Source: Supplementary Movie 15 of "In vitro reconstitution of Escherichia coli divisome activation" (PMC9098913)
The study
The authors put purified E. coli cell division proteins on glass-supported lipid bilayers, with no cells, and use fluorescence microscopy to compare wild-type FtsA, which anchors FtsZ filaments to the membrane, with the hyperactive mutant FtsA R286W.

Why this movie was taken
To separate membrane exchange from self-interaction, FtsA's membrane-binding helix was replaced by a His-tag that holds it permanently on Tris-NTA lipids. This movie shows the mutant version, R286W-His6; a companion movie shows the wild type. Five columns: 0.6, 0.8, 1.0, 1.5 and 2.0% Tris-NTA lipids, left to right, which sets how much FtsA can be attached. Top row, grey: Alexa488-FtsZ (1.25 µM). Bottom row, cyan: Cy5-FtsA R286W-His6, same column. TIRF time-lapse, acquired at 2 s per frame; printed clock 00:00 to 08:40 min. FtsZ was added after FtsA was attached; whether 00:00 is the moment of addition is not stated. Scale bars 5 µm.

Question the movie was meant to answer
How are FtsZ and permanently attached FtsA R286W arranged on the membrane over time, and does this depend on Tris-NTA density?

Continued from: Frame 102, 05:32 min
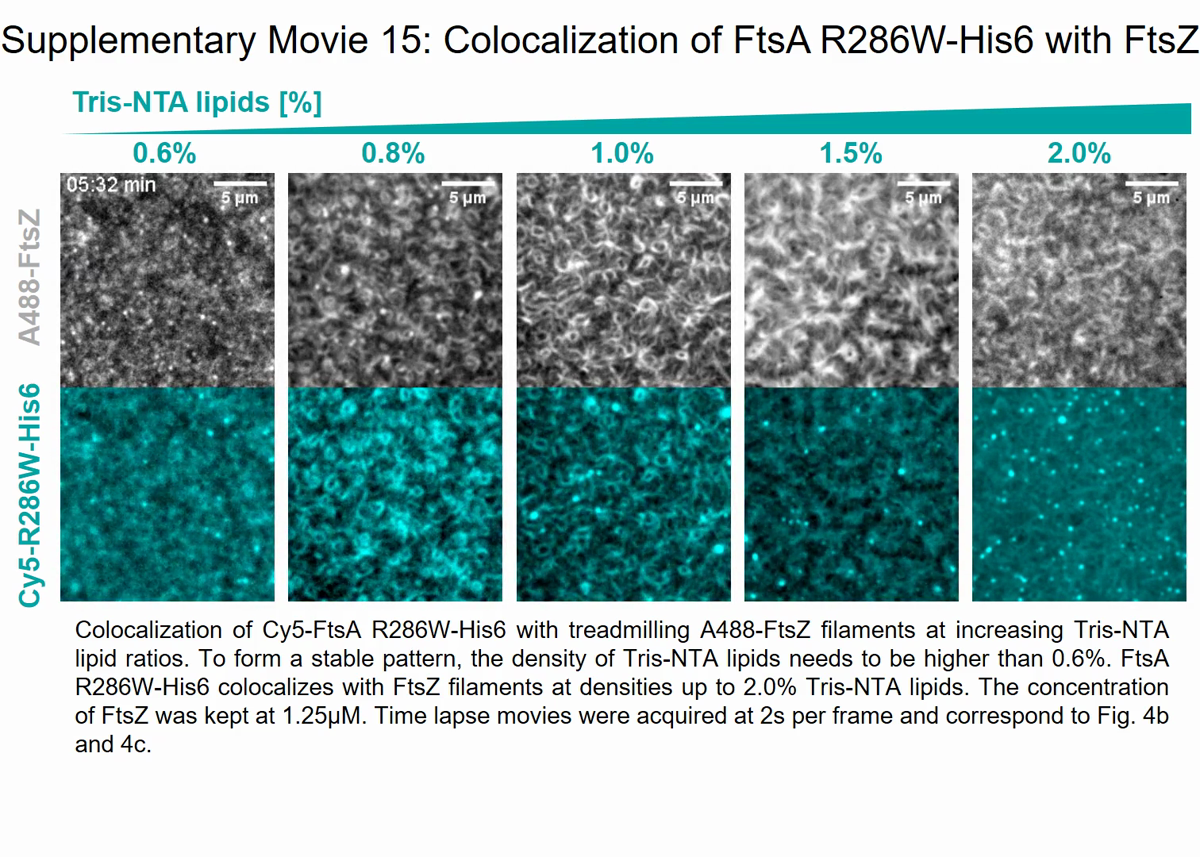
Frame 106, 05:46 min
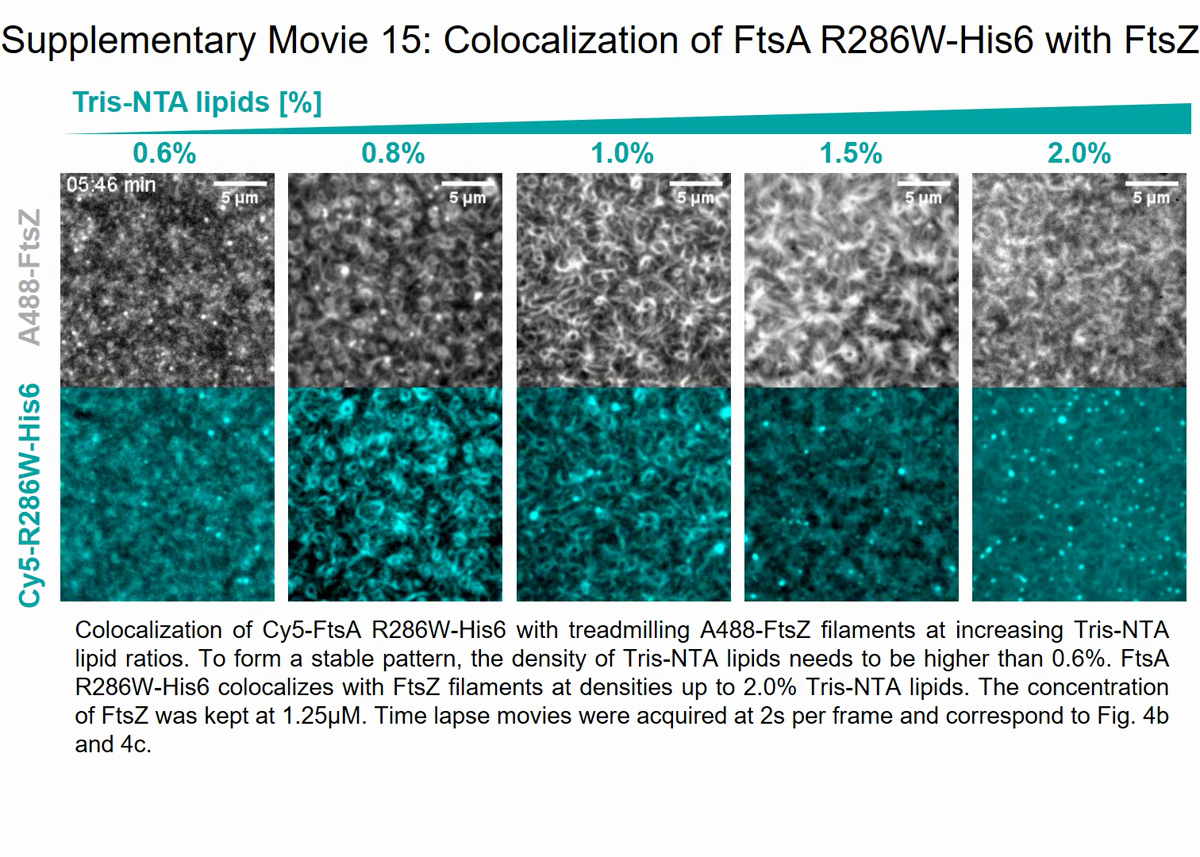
FtsA R286W at 0.8% now shows as many separate small rings and short arcs, as its diffuse signal between them gives way to clear dark gaps. Most of this happens within about 6 s across the whole field, while the rings keep their places and brightness and the gaps in FtsZ hardly change. A focus change or loss of background haze therefore explains it better than tethers moving from bare membrane onto filaments. The FtsA ring near the upper edge still holds its place, along with several others, while the short strands between them bend and reconnect. Many rings are about a micrometre across; at the roughly 34 nm/s measured for rings of similar size in a related reconstitution (PMC5979038), one lap would take about a minute and a half. A standing ring could therefore still be turning over, even though rotation is not visible.

At 0.6% FtsA stays finely mottled in good focus, following the uneven FtsZ speckle, and the patch near the left edge weakens slightly; no strands form, so the lack of a network is confirmed. At 1.0% FtsZ hooks and rings keep exchanging, and at 1.5% FtsZ bundles change slowly around the dark gaps.

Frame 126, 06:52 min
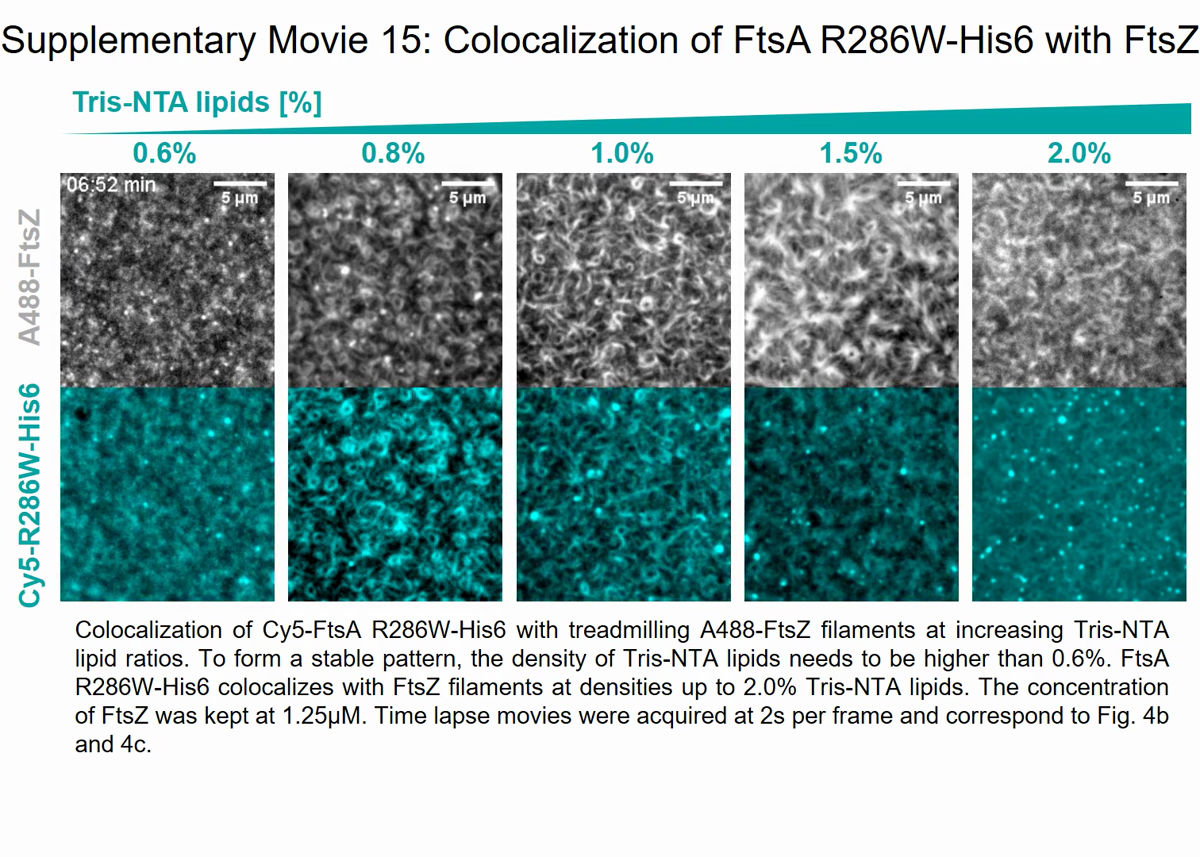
FtsZ at 1.0% turns over most of its mesh in these 66 s, yet one ring about 1.4 µm across, low in the field, closes up and holds its place in both FtsZ and FtsA R286W. Open strands around it come and go, so a closed path again outlasts them. Treadmilling around the loop would renew it without moving it, though rotation is not resolved and slow exchange could look the same. FtsA still forms a matching curved network there.

At 0.6% the FtsZ patch near the left edge of the upper field fades, while another site lower on the left brightens slightly; FtsA rises and falls with both. A small FtsA-poor spot near the upper left corner has been there since the start, except where defocus hid it, and could be a membrane defect.

At 0.8% the rings and arcs change only until 05:52. After that both layers repeat one image, so they say nothing about whether curled filaments last. At 1.5% most FtsZ bundles keep their places around dark gaps, changing only slowly. The 2.0% column is still the repeated image.

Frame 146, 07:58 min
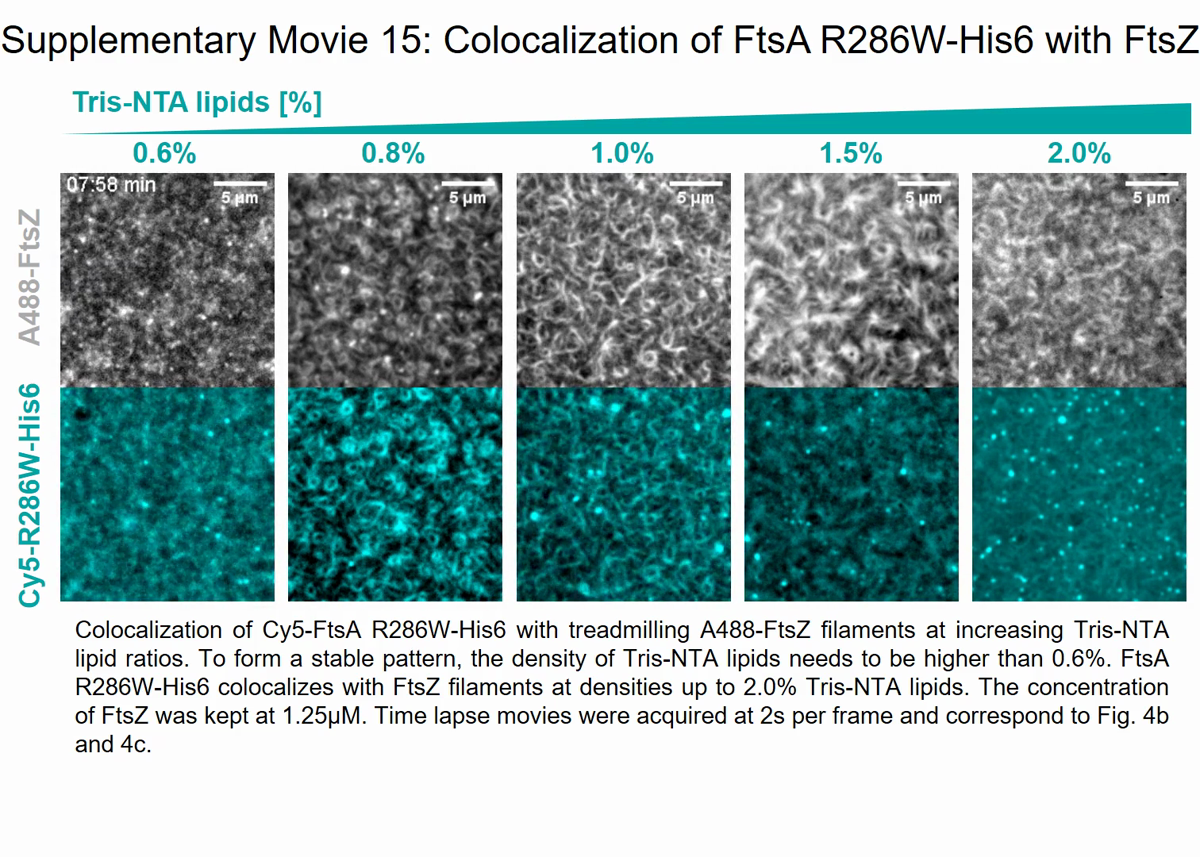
FtsZ and FtsA R286W at 0.6% again gather briefly without forming filaments. A compact FtsZ cluster about 2 µm across appears left of centre by 07:24 and peaks near 07:34 at about 1.5 times the average, with a FtsA patch at the same place; both have partly dispersed by 07:58. FtsZ probably holds together long enough to collect a few mobile tethers, then falls apart before enough contacts accumulate. The FtsA-poor spot stays, as a membrane defect would.

At 1.0% FtsZ turns over substantially: many hooks and rings give way to longer, gently curved strands, while FtsA keeps a curved network. The curled state therefore remains reversible here. One ring low in the field nevertheless persists in both layers, so closed paths can outlast the strands around them.

At 1.5% FtsZ bundles change little up to 07:22, after which that column also becomes a repeated image. At 0.8% and 2.0% both layers are repeated images throughout, so their stillness is not stability.

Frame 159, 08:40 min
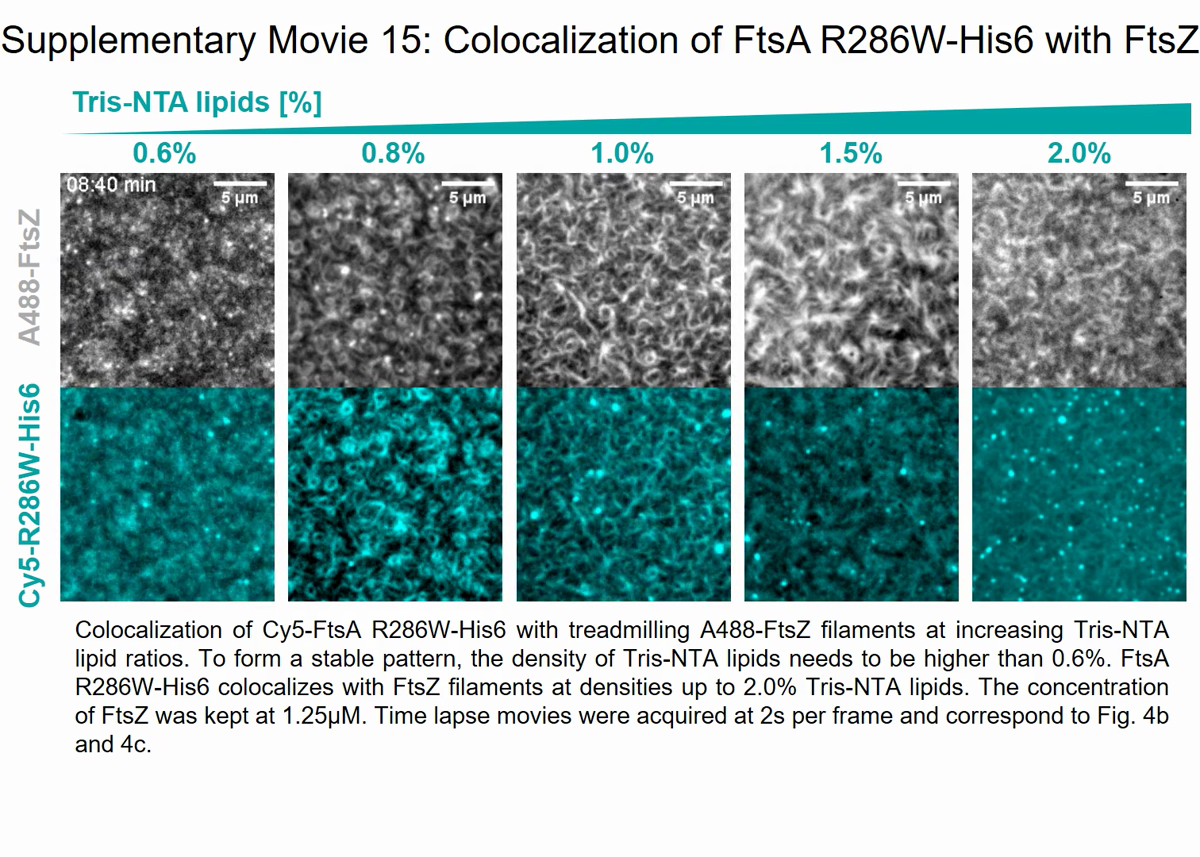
FtsZ and FtsA R286W at 0.6% gather together once more. FtsZ brightens in a patch left of centre from about 08:28, and a FtsA patch at the same place becomes clear by 08:34-08:40, with no strands in either layer. FtsZ probably concentrates mobile tethers briefly, but too few contacts form to hold filaments down. The patch lies within a few tenths of a micrometre of the one at 07:34, and FtsZ there never fell fully back in between, so a local membrane feature may favour this site. The FtsA-poor spot remains.

At 1.0% FtsZ builds some longer, straighter strands, including bundles several micrometres long, while hooks and small rings persist among them. The ring low in the field still stands in both layers, and FtsA keeps a curved network matching FtsZ. Permanently attached tethers can therefore still follow changing filaments, probably by diffusing laterally with their lipids.

At 0.8%, 1.5% and 2.0% both layers are repeated images, so they say nothing about late stability.

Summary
FtsZ filaments are held on the membrane by many weak contacts with FtsA R286W, which is itself fixed to Tris-NTA lipids. Filaments keep remodelling, probably by treadmilling, and tethers follow them, probably by diffusing with their lipids. At 0.6% FtsZ stays speckled throughout and FtsA is mottled in step with it, with shared patches about 2 µm wide that come and go (about 04:14, 05:32, 07:34 and 08:40). At 0.8% both proteins form long curved tracts at 00:00, alternate between straighter and more looped phases (straighter again at 04:14–04:28), and are mostly small rings and arcs by 05:20–05:52. At 1.0% a dense mesh keeps exchanging hooks, rings and longer strands to 08:40, with FtsA in a matching network. At 1.5% FtsZ coarsens modestly into bundles that largely keep their places, over dim FtsA that still follows them. At 2.0% FtsZ forms a crowded, fast-changing mesh over FtsA that follows it only faintly. Repeated images replace live data at 2.0% from 03:10, at 0.8% from 05:52 and at 1.5% from 07:22, so these columns cannot show late stability.

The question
The movie answers this largely. FtsZ arrangement depends on Tris-NTA density: it forms no stable network at 0.6% in any frame, but does from 0.8% upward. Persistence also differs: over about 100 s the FtsZ pattern keeps a correlation of about 0.2 at 1.0%, 0.8 at 1.5% and 0.1 at 2.0%. FtsA R286W follows FtsZ at every density, including 0.6%: with panels registered and puncta set aside, fine textures correlate at about 0.65–0.85, and their changes over time match too. So permanent attachment does not stop it following remodelling filaments. What falls is the depth of the FtsA pattern, to about 8% of the signal at 2.0%, which is why it looks uniform there. In the companion wild-type movie the same comparison gives about 0.55–0.73 at 0.6–0.8%, but only about 0.2–0.3 at 1.5% and below 0.1 at 2.0% (the 1.0% panels could not be registered), so the mutant keeps its co-pattern at densities where wild type loses it. Treadmilling direction is unresolved, and display scaling may differ between columns.

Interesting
1. Closed loops outlast open strands. At 0.8%, long tracts give way to micrometre-sized rings by 05:20–05:52, and at 1.0% one ring about 1.4 µm across stands from about 05:20 to 08:40 in both layers while the mesh around it turns over. Sparse tethers may let single filaments express their natural curvature, and treadmilling may renew a closed path. I am fairly sure of the change at 0.8%, but not of its cause or permanence. Longer recordings with single-molecule FtsZ tracking would test this.

2. At 0.6%, FtsZ and FtsA gather in transient patches without strands, twice at the same site to within a few tenths of a micrometre. This could be cooperative capture that fails below a critical contact number, or a local membrane feature. I am fairly sure of the co-patches, since both layers rise and fall together, but not of which comes first. Faster alternating imaging, finer density steps and a lipid dye would help.

3. At 1.5%, FtsA's diffuse signal falls by more than two-fifths by about 01:06 and then levels off, while its puncta grow clearer. That argues against bleaching; clearing of out-of-focus or unbound FtsA, or a focus change, is likelier. At 1.0% the FtsA pattern trails FtsZ's by a constant 6–10 s, unlike the other columns; an offset in how the two series were assembled is likelier than slow tethers. I am unsure of both. Focus-locked imaging, FRAP and synchronised channels would separate these.

